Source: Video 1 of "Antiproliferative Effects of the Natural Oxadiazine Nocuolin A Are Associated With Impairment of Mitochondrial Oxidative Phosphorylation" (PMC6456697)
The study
The authors test nocuolin A (NocA), a natural oxadiazine isolated from a Nodularia cyanobacterium, on human HCT116 colon cancer cells grown as flat monolayers or as multicellular spheroids, and ask how it acts on the cells.

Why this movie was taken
To follow a living spheroid during drug exposure. It shows one spheroid of HCT116 cells whose nuclei carry the red fluorescent protein mKate2, given NocA at 10 µM for 48 h and then a second dose at the same concentration for another 48 h. A separate movie shows the solvent control. Single panel, IncuCyte live-cell imager: grey is the phase-contrast image, red is the nuclear label, whose signal the authors also use as an indication of viability. The printed clock runs from day 0, 0:00 to day 4, 0:00; the methods give one image every 4 h for spheroids, but the interval in this movie is not stated. Scale bar 300 µm.

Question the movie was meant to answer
Do the size, shape, outline and red signal of the spheroid change during exposure to NocA, and if so when and where?

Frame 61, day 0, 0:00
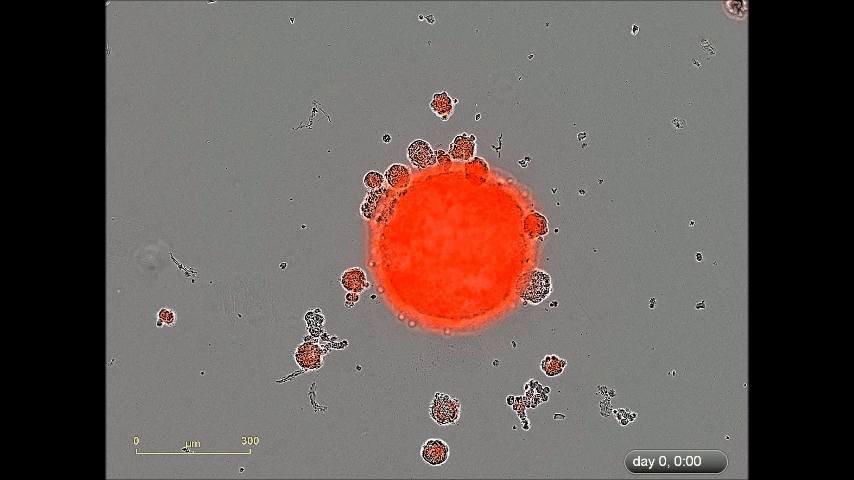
HCT116 colon cancer cells have built a compact spheroid about 400-450 µm across, held together by cadherin-based cell-cell adhesion. In this line P-cadherin is needed as well: HCT116 cells that had lost it but kept E-cadherin failed to join spheroids [PMC5773514]. Oxygen and nutrients enter only from the surface, so cells in an outer rim divide while deeper ones become hypoxic and slow down, or even die, as shown in week-old HCT116 spheroids [PMC9142582]. A drug must take the same route inward, which makes the spheroid a harder and more tumour-like target than a monolayer. NocA at 10 µM will therefore probably meet the rim cells first. Each nucleus carries mKate2, and a dying cell should lose this protein as its membranes fail and its contents leak or degrade, although a stable fluorescent protein can lag behind death itself.

At the start the spheroid appears intact: its outline is smooth and nearly circular, and mKate2 is strong across its whole width, as expected if most cells are viable. The signal is summed through the depth and close to saturated, so a weak or dead core could go unseen. Small satellite aggregates, roughly 40-80 µm wide, sit against the rim or lie free nearby. Most carry mKate2, but some are granular and nearly unlabelled. Those may contain cells that died before the drug could act, or living cells that express little mKate2; the label cannot separate the two.

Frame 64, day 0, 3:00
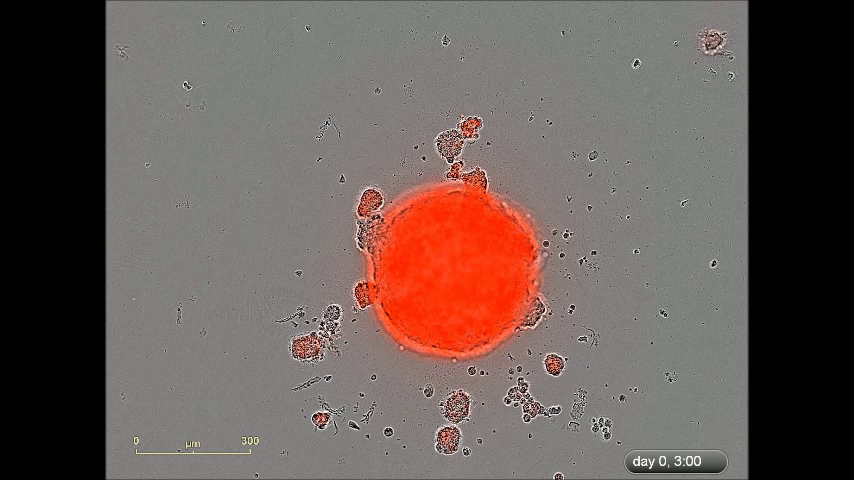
The spheroid still holds together three hours into NocA, with no clear sign that cells are dying in bulk. Its diameter is about the same, within a few percent, and mKate2 stays near saturation across its width, although early damage, or loss in only some cells, could be masked. The outline is slightly less circular, flattened on the upper right, but that is too small to call a drug effect.

The satellites have changed more. One formerly free labelled aggregate now touches the left rim, the granular one on the lower right sits flatter against the spheroid, and two at the upper left have probably merged. Cohesive HCT116 cells would do this as adhesions form and surface tension rounds them together, and aggregates beside the solvent-control spheroid join up in the same three hours. The labelled one on the upper-right rim is no longer distinct, either absorbed or moved.

More small round bodies now lie around the spheroid, perhaps shed cells. However, the spheroid and its neighbours have also shifted position, so disturbed medium could have redistributed existing debris. A faint mKate2 haze appears nearby, but the solvent control gains an equal one, so it is probably glare and not protein leaking from cells hurt by NocA.

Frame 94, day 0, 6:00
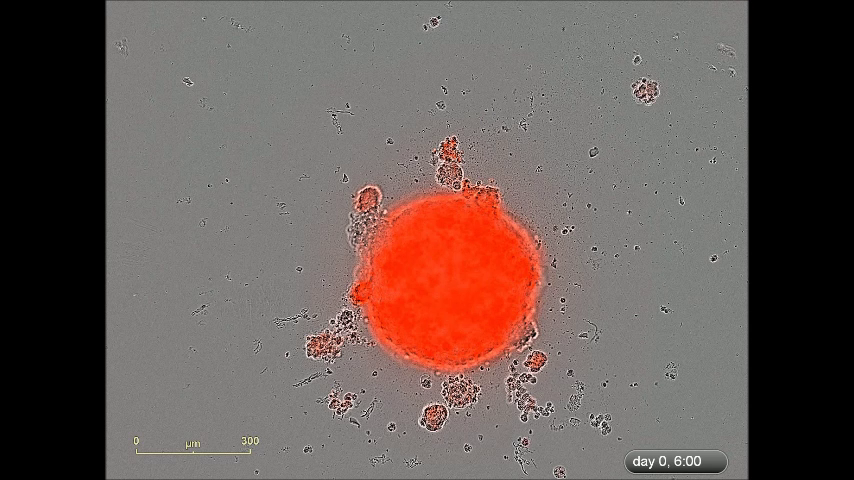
The small satellite aggregates are losing cohesion before the main spheroid shows clear damage. Several have gone from compact to lumpy clusters of rounded cells, and the small labelled one at the lower left has broken into separate bodies with weaker mKate2. The granular cap on the upper-left flank has also loosened and dimmed. Cells rounding up and letting go of each other fit early death; in HeLa cells nocuolin A causes vacuolisation within about an hour, then rounding and blebbing [PMC5333925]. NocA could reach satellite cells quickly because few are buried. Some were already poor at the start, but the solvent control's aggregates stay compact and labelled at 6:00, with several fused into one rounded body, so the loosening here is probably a drug effect.

The spheroid remains nearly circular and near-saturated in mKate2. It is wider by at most about 5%, within what a focus shift or growth could give, since the control widens by a similar few percent.

Free aggregates on several sides have moved inward, some by tens of micrometres or more. This suggests passive settling in a concave well, which brings aggregates into contact. Whether they then fuse depends on living adhesion, and here they do not round up together as the control's do. More fine debris lies beyond the upper-right rim, of unknown origin.

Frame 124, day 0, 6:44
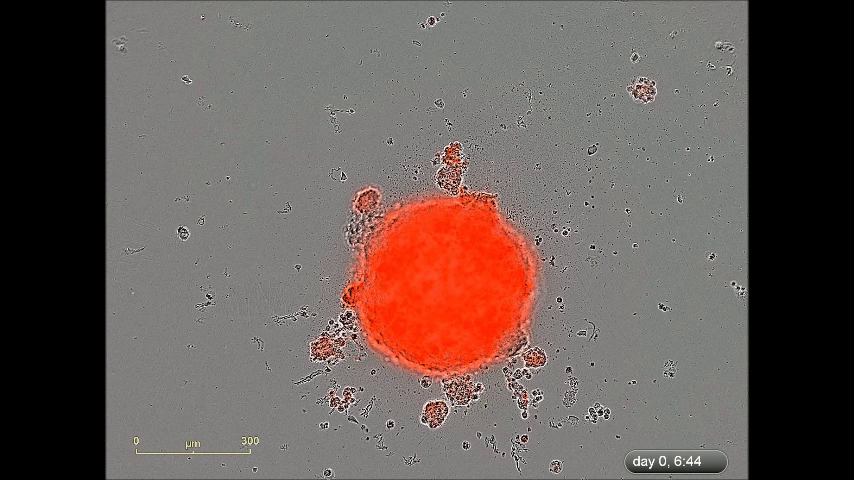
Little in the system visibly changes over these 44 minutes: the satellites stay loosened and the main spheroid keeps its mass. The labelled aggregates above and to the lower right look slightly more granular and carry a little less mKate2. Dying cells losing nuclear protein would do this, but the image is dimmer and sharper overall, and the solvent control shows the same imaging change at this time, so fresh loss cannot be claimed. The cluster at the lower left stays split into rounded cells and shows no sign of re-adhering.

The spheroid is still about 470 µm wide and near-saturated in mKate2, so its cells have not died or detached in bulk. Its margin looks somewhat rougher, with a broader pale band along the left and lower rim. The outermost cells may be starting to loosen, as expected if NocA reaches them first, but sharper focus or a slight tilt could look the same.

Fine particles look denser beside the upper-right rim, but they also look denser around the control in this sharper image, so they need not come from fragmenting cells. The surrounding mKate2 haze weakens by the same amount in both wells, which favours glare over leaked protein.

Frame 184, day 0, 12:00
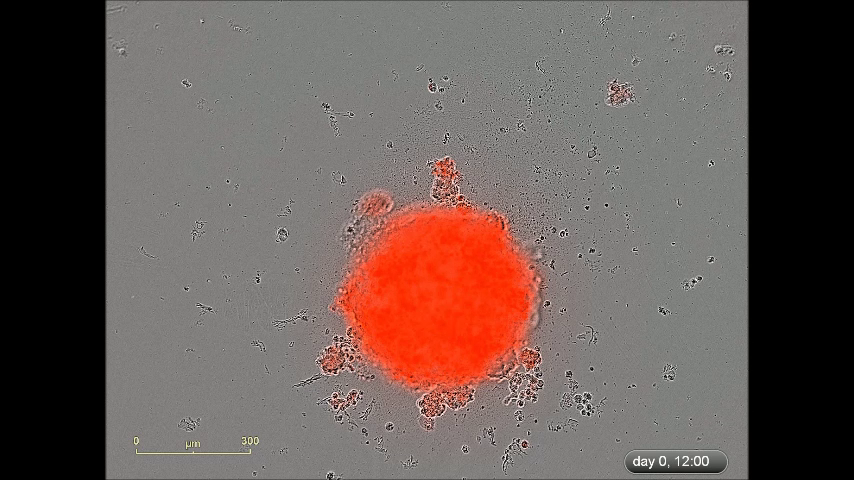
The spheroid's outermost cells now seem to be loosening, while the mass beneath them stays together. At 9:00 and again at 12:00 the rim looks more beaded, whereas the solvent-control spheroid keeps a smooth edge, and by 12:00 pale, rounded bulges with little mKate2 stand out along the right flank. These could be surface cells rounding, blebbing and losing nuclear protein, as expected where NocA arrives first. They are partly out of focus, though, so loose dead cells or debris resting against the spheroid remain possible.

The body of the spheroid is still near-saturated in mKate2 and has not shrunk. It measures a few percent wider, which may reflect growth, loosening, focus or the left satellite, now flattened into a low, ragged bump; the control also widens by about 3%.

The lower aggregates have drawn up against the spheroid, while the distant upper-right one moves inward by only about 20 µm, which fits slow settling. That aggregate is also more irregular, and the lower-right cluster remains a loose group of rounded cells, so contact is not restoring compactness. In the control a satellite touching the spheroid instead fuses smoothly into its flank. The upper-left satellite's dimming is partly defocus. The mKate2 haze has returned equally in both wells, so it is not leakage caused by NocA.

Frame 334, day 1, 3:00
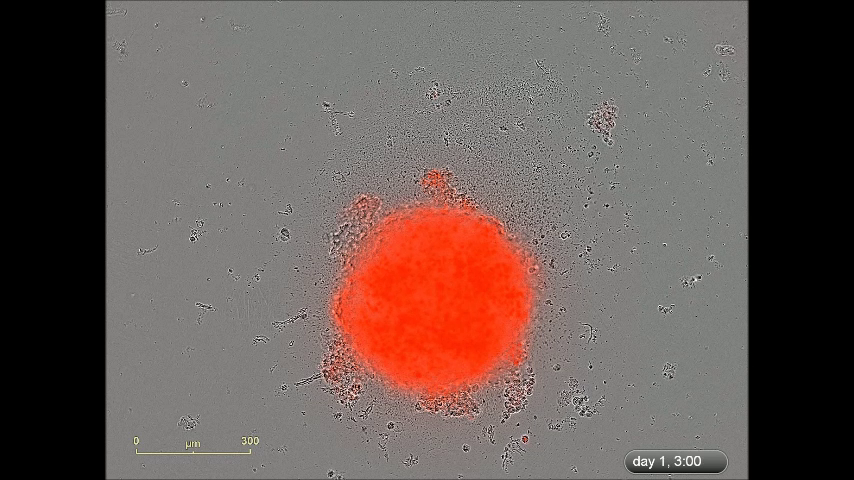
The spheroid's core population still holds together and keeps its mKate2 at 27 h, while most of the satellites are breaking down into granular remains. Between 12:00 and 27:00 the satellite cells gradually lose distinct rounded outlines. The two lower-left clusters merge into one grainy mass, the upper one slumps, and the distant one loses mKate2 while drifting about 75 µm inward. The solvent control's satellites stay compact and well labelled over the same hours, so this is probably a NocA effect. It fits dying cells fragmenting; nocuolin A triggers caspase-dependent apoptosis in HeLa cells [PMC5333925], though the label here cannot tell apoptosis from other death.

Fine particles accumulate steadily around the spheroid, most densely above and to its right. They gather almost as densely around the control, so most are probably settling debris and not fragments produced by the drug.

The spheroid's width is unchanged within a few percent. The strongly labelled lower-right satellite flattens into the rim and the left bump becomes smoother, suggesting some cells still adhere and remodel. The pale right-flank bulges had largely gone by 15:00, so my earlier reading of surface loosening there was too strong; they may have been loose debris.

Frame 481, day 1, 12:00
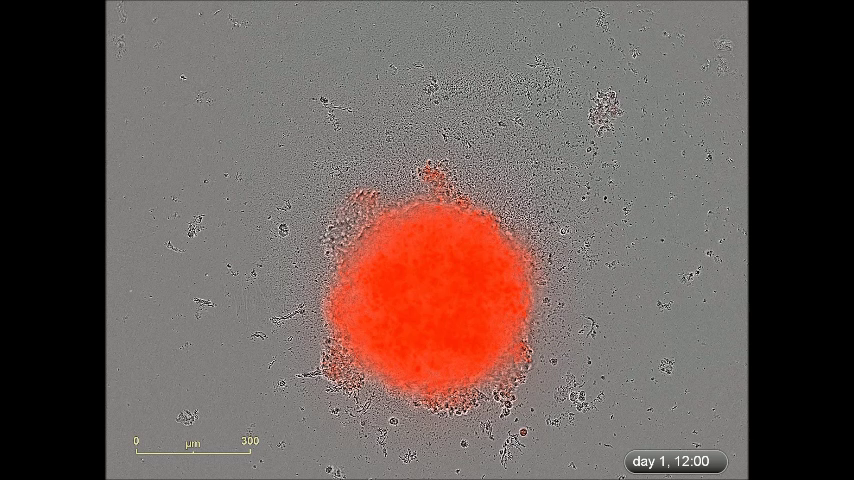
The spheroid's surface layer now seems to be losing its tight packing, while the deeper mass holds together. Over these nine hours the left and upper-left margin gradually changes from a fairly sharp edge to a broad, speckled band with weaker mKate2. At the lower right, the labelled cells that had flattened into the rim become a beaded row of rounded cells. Surface cells letting go of their neighbours and starting to lose nuclear protein would look like this, and NocA reaches them first. The upper-left softening may be partly defocus, but the beading beside the lower rim is sharp.

My earlier suggestion that these regions were adhering and remodelling now looks doubtful.

The interior stays near-saturated in mKate2. The spheroid widens by only about 2-3%, more consistent with a loosening edge than with clear growth. The satellites remain granular, and the distant one is nearly unlabelled, so cells outside the spheroid still show the most damage.

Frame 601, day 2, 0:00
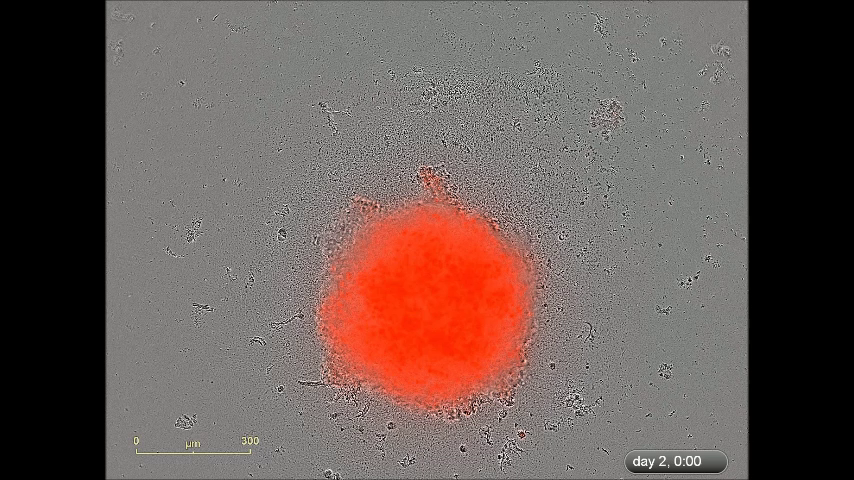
The spheroid's outer shell seems to be loosening more widely by 48 h, the end of the first NocA dose, while the centre keeps strong mKate2. The pale, speckled margin seen on the left has gradually broadened and now also runs along the top and right flank, so the brightest zone is confined further inward and is a few percent narrower. Surface cells could be separating and losing nuclear protein. However, a looser or thinner layer also sums less signal through its depth, so dimming there does not prove death.

The whole mass widens by only about 2%. The solvent-control spheroid has also widened over the two days, but its bright centre has widened with it and its edge is still sharp. Size alone therefore says little about NocA; the pale margin is what sets this spheroid apart.

The upper-left, lower-left and lower-right clusters lose mKate2 and their rounded cell outlines, consistent with dying cells breaking down. Fine particles thicken around the whole spheroid. A ring about two-thirds as dense surrounds the control, so shed fragments can account for only part of it. The core shows no bulk loss, although near-saturation could still hide deaths inside.

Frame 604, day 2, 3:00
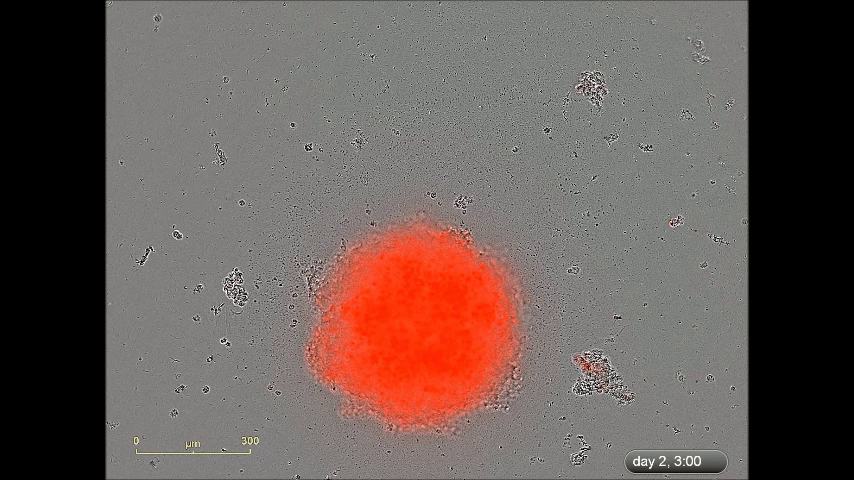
The spheroid's cells stay bound together through what was probably the second NocA dose, while weakly held material around them is displaced. Within this single three-hour step the fine particles thin out, the labelled tag on the upper rim disappears, and the surrounding clusters are rearranged. The solvent control, whose medium was also changed after 48 h, is rearranged in the same step, so liquid flow explains this better than any cell response. The granular cluster now free to the right, about 150 µm long and with a little mKate2 at one end, may be made of these dislodged remnants, but it cannot be traced to them.

The flow also tests cohesion: the speckled shell largely stays on, so its cells are loosened but still attached. Part of the pale upper-left margin has gone, however, so I probably counted lodged debris there as loosening surface cells.

Beaded, weakly labelled cells persist on the left and lower-right flanks. The mass measures about 4% narrower, as expected when loose material comes off its edge, and the strongly labelled centre about 3% narrower. The control shrinks by a similar amount in this step, so no effect of the second dose is visible yet.

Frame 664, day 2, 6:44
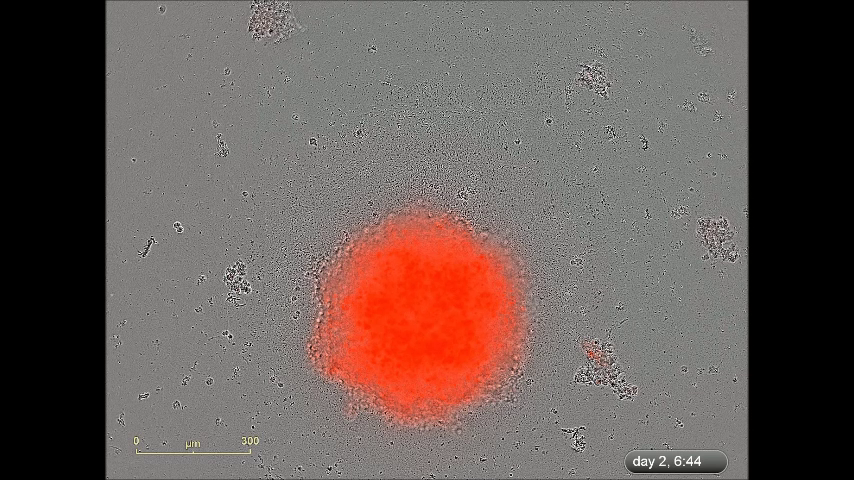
The spheroid's strongly labelled centre begins to narrow early in the second dose, while its surface cells stay loosened but attached. The pale, beaded shell is slightly broader over the top and along the right flank, and the near-saturated centre is about 3% narrower, with the total width essentially unchanged. Cells at the inner edge of the shell are probably losing nuclear protein or thinning out. The change is small and a focus or tilt shift could add to it, but the solvent control's centre does not narrow over the same hours.

Two granular clusters, each roughly 110-140 µm across and with only faint mKate2, appear away from the spheroid by 6:00 and then stay put. Cells could not form such masses so quickly, so they are probably dead or dying remnants lifted by dosing and now resettled. They may include the material lost from the rim, although their origin was not seen. Fine particles also thicken again, as they do around the control, which fits resettling after the medium was disturbed. A small labelled cluster to the right loses its visible mKate2, again showing weaker survival outside the spheroid.

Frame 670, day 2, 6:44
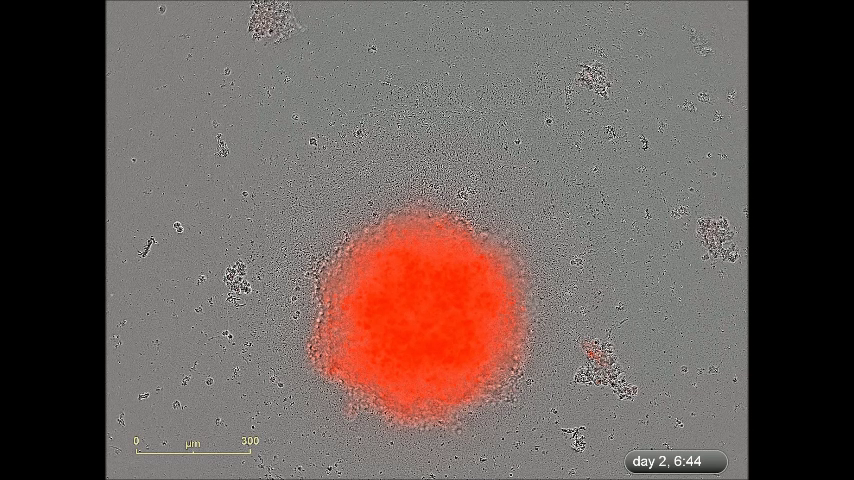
The spheroid shows no visible change here: the clock still reads 6:44 and the cells, clusters and particles all match, so this is the same moment held on screen. It says nothing new about how fast the second NocA dose acts, and the lack of change is not evidence of resistance.

Taken as a single state, the spheroid now has a strongly labelled central mass roughly 400-430 µm wide inside a paler, beaded shell, for a total of about 560 µm. The solvent-control spheroid has grown to nearly the same total width, but its strong label has widened with it. Here the centre is back near its starting width although the whole mass is about 15% wider, so the shell probably includes cells that were strongly labelled on day 1 and have since dimmed. Growth during the first two days may explain much of the added width, with loosening at the edge adding to it. Near-saturated mKate2 still hides any early losses in the centre.

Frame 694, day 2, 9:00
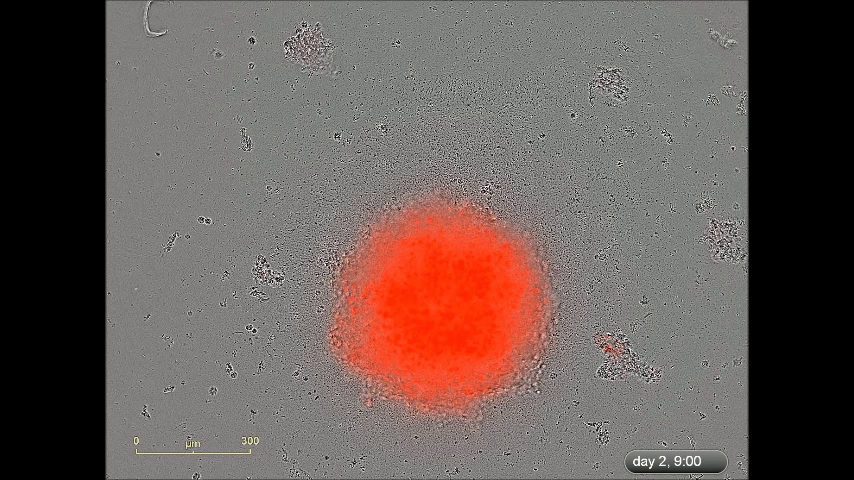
The spheroid's shell continues to loosen and its strongly labelled centre to narrow slowly in the hours after the probable second NocA dose. The near-saturated centre is about 3% narrower than at 6:44, while the solvent control's is not. Along the upper-left and upper margin, the shell's mKate2 becomes somewhat weaker and grainier, and a few single labelled cells now stand out among paler neighbours on both flanks. Outer cells therefore seem to be affected unevenly: some retain nuclear protein, while others have probably lost it or spread into a thinner layer. A slight focus change could contribute. The total width changes by only about 1-2%, too little to call further expansion.

The outlying clusters stay granular, and the upper-right one loses most of its faint label, consistent with dead remnants. The whole field has shifted, but relative to the spheroid several clusters also move inward, the upper one by roughly 100 µm. They are thus still settling, which corrects my earlier statement that they stayed put; this is passive movement, not regained adhesion.

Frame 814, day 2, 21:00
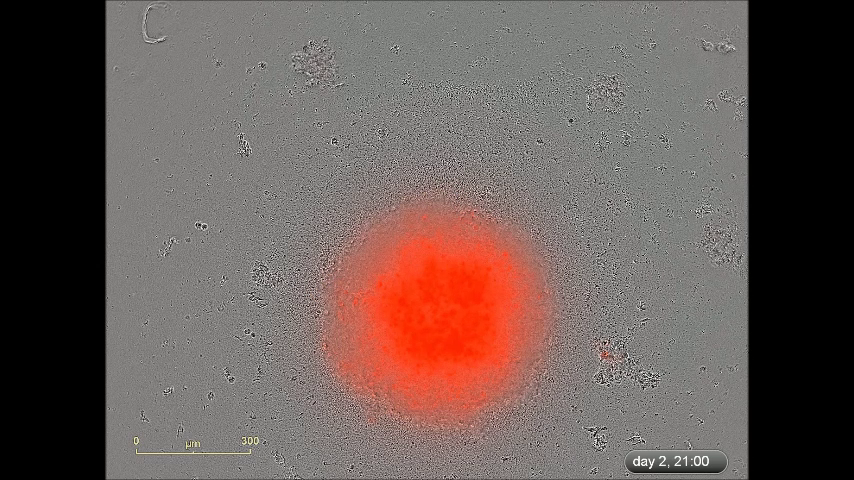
The spheroid's zone of strong mKate2 goes on shrinking inward, now plainly enough to show that damage reaches beyond the surface cells. From 9:00 to 21:00 the near-saturated centre narrows gradually by about a tenth, from about 395 to 360 µm, while the total width grows by only about 4%. The paler shell therefore widens mainly at the centre's expense, so outward spreading cannot be the main cause. In the solvent control the bright centre widens by about 6% over the same hours and the edge stays distinct, so the loss is probably an effect of NocA. Cells progressively deeper in the mass are probably losing nuclear protein as they die, as expected if NocA acts from the outside in, although slumping into a thinner mass could also lower the summed signal.

The beaded outer cells look less distinct and the rim more diffuse. Cells breaking down would do this, but the outlying clusters also look fainter, so overlying debris or defocus may be blurring the edge. Fine particles thicken around the spheroid and the faint mKate2 haze beyond the rim broadens, but both do the same around the control, so neither shows shedding or leakage caused by the drug.

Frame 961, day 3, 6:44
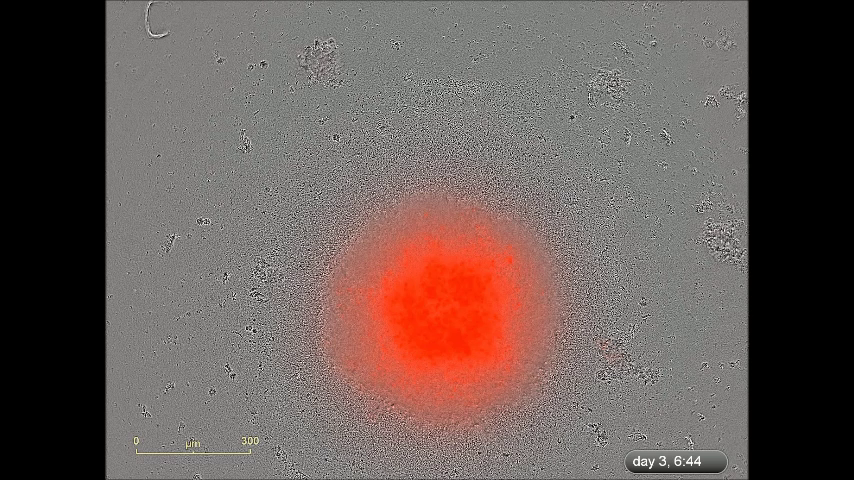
The spheroid's outer shell goes on losing nuclear protein, while the advance toward the core slows. From 21:00 to 6:44 mKate2 fades gradually through the shell, most clearly on the left and lower flanks. The near-saturated centre narrows by a further 5-7%, most of it before 3:00, and the total width barely changes. Most shell cells are therefore probably dead or dying in place, with their remains still forming a layer. The core may be spared by poor NocA penetration or lower sensitivity of slow-cycling cells, but saturation could equally hide thinning or losses there. In the solvent control the bright centre does not shrink.

Rounded cells along the rim are distinct again at 0:00, so the earlier blurring was partly focus, but they fade into a fine-grained margin by 3:00 to 6:00. The right-hand outlying cluster looks sharper over the same period, which argues against general defocus this time and favours cells breaking down. The ring of particles is slightly denser, but the control has a similar one, so shed fragments can make up only part of it. The labelled remnant on the lower right also loses most of its mKate2.

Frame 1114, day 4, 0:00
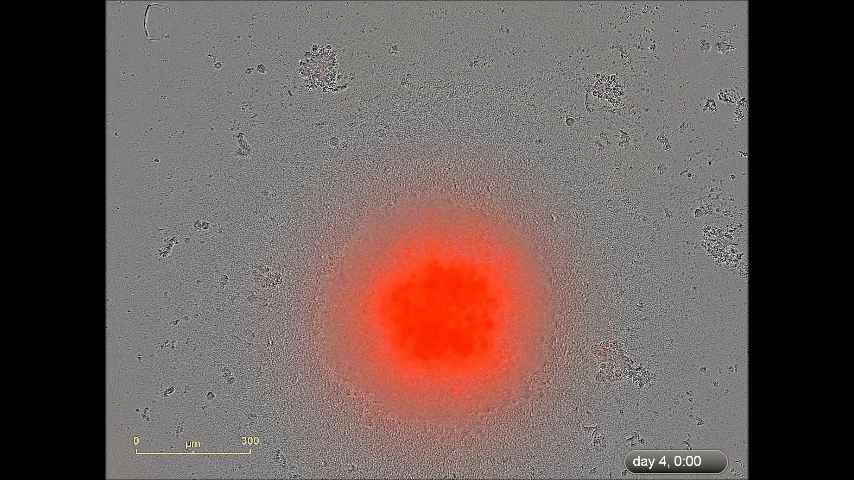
The spheroid's shell cells go on losing nuclear protein over the last 17 hours, while the core population changes little. The few labelled spots left in the shell, mainly on the left and lower flanks, fade gradually into an even, weak mKate2 signal, as expected if dead cells there are breaking down. The near-saturated centre stays about 335 µm wide, and total width remains near 600 µm, so the inward advance has stalled. Core cells may be protected by poor NocA penetration or slow cycling, but persistent mKate2 could also come from recently dead cells that have not yet leaked or degraded it.

The diffuse mKate2 haze beyond the rim goes on broadening, but it grows to the same level around the solvent-control spheroid, which keeps its label. Scattered light or another source common to both wells is therefore more likely than protein leaking from cells killed by NocA. The paler particle ring at the end is mostly a focus change, not clearance. After two doses, the spheroid is an enlarged, diffuse mass around a smaller labelled core.

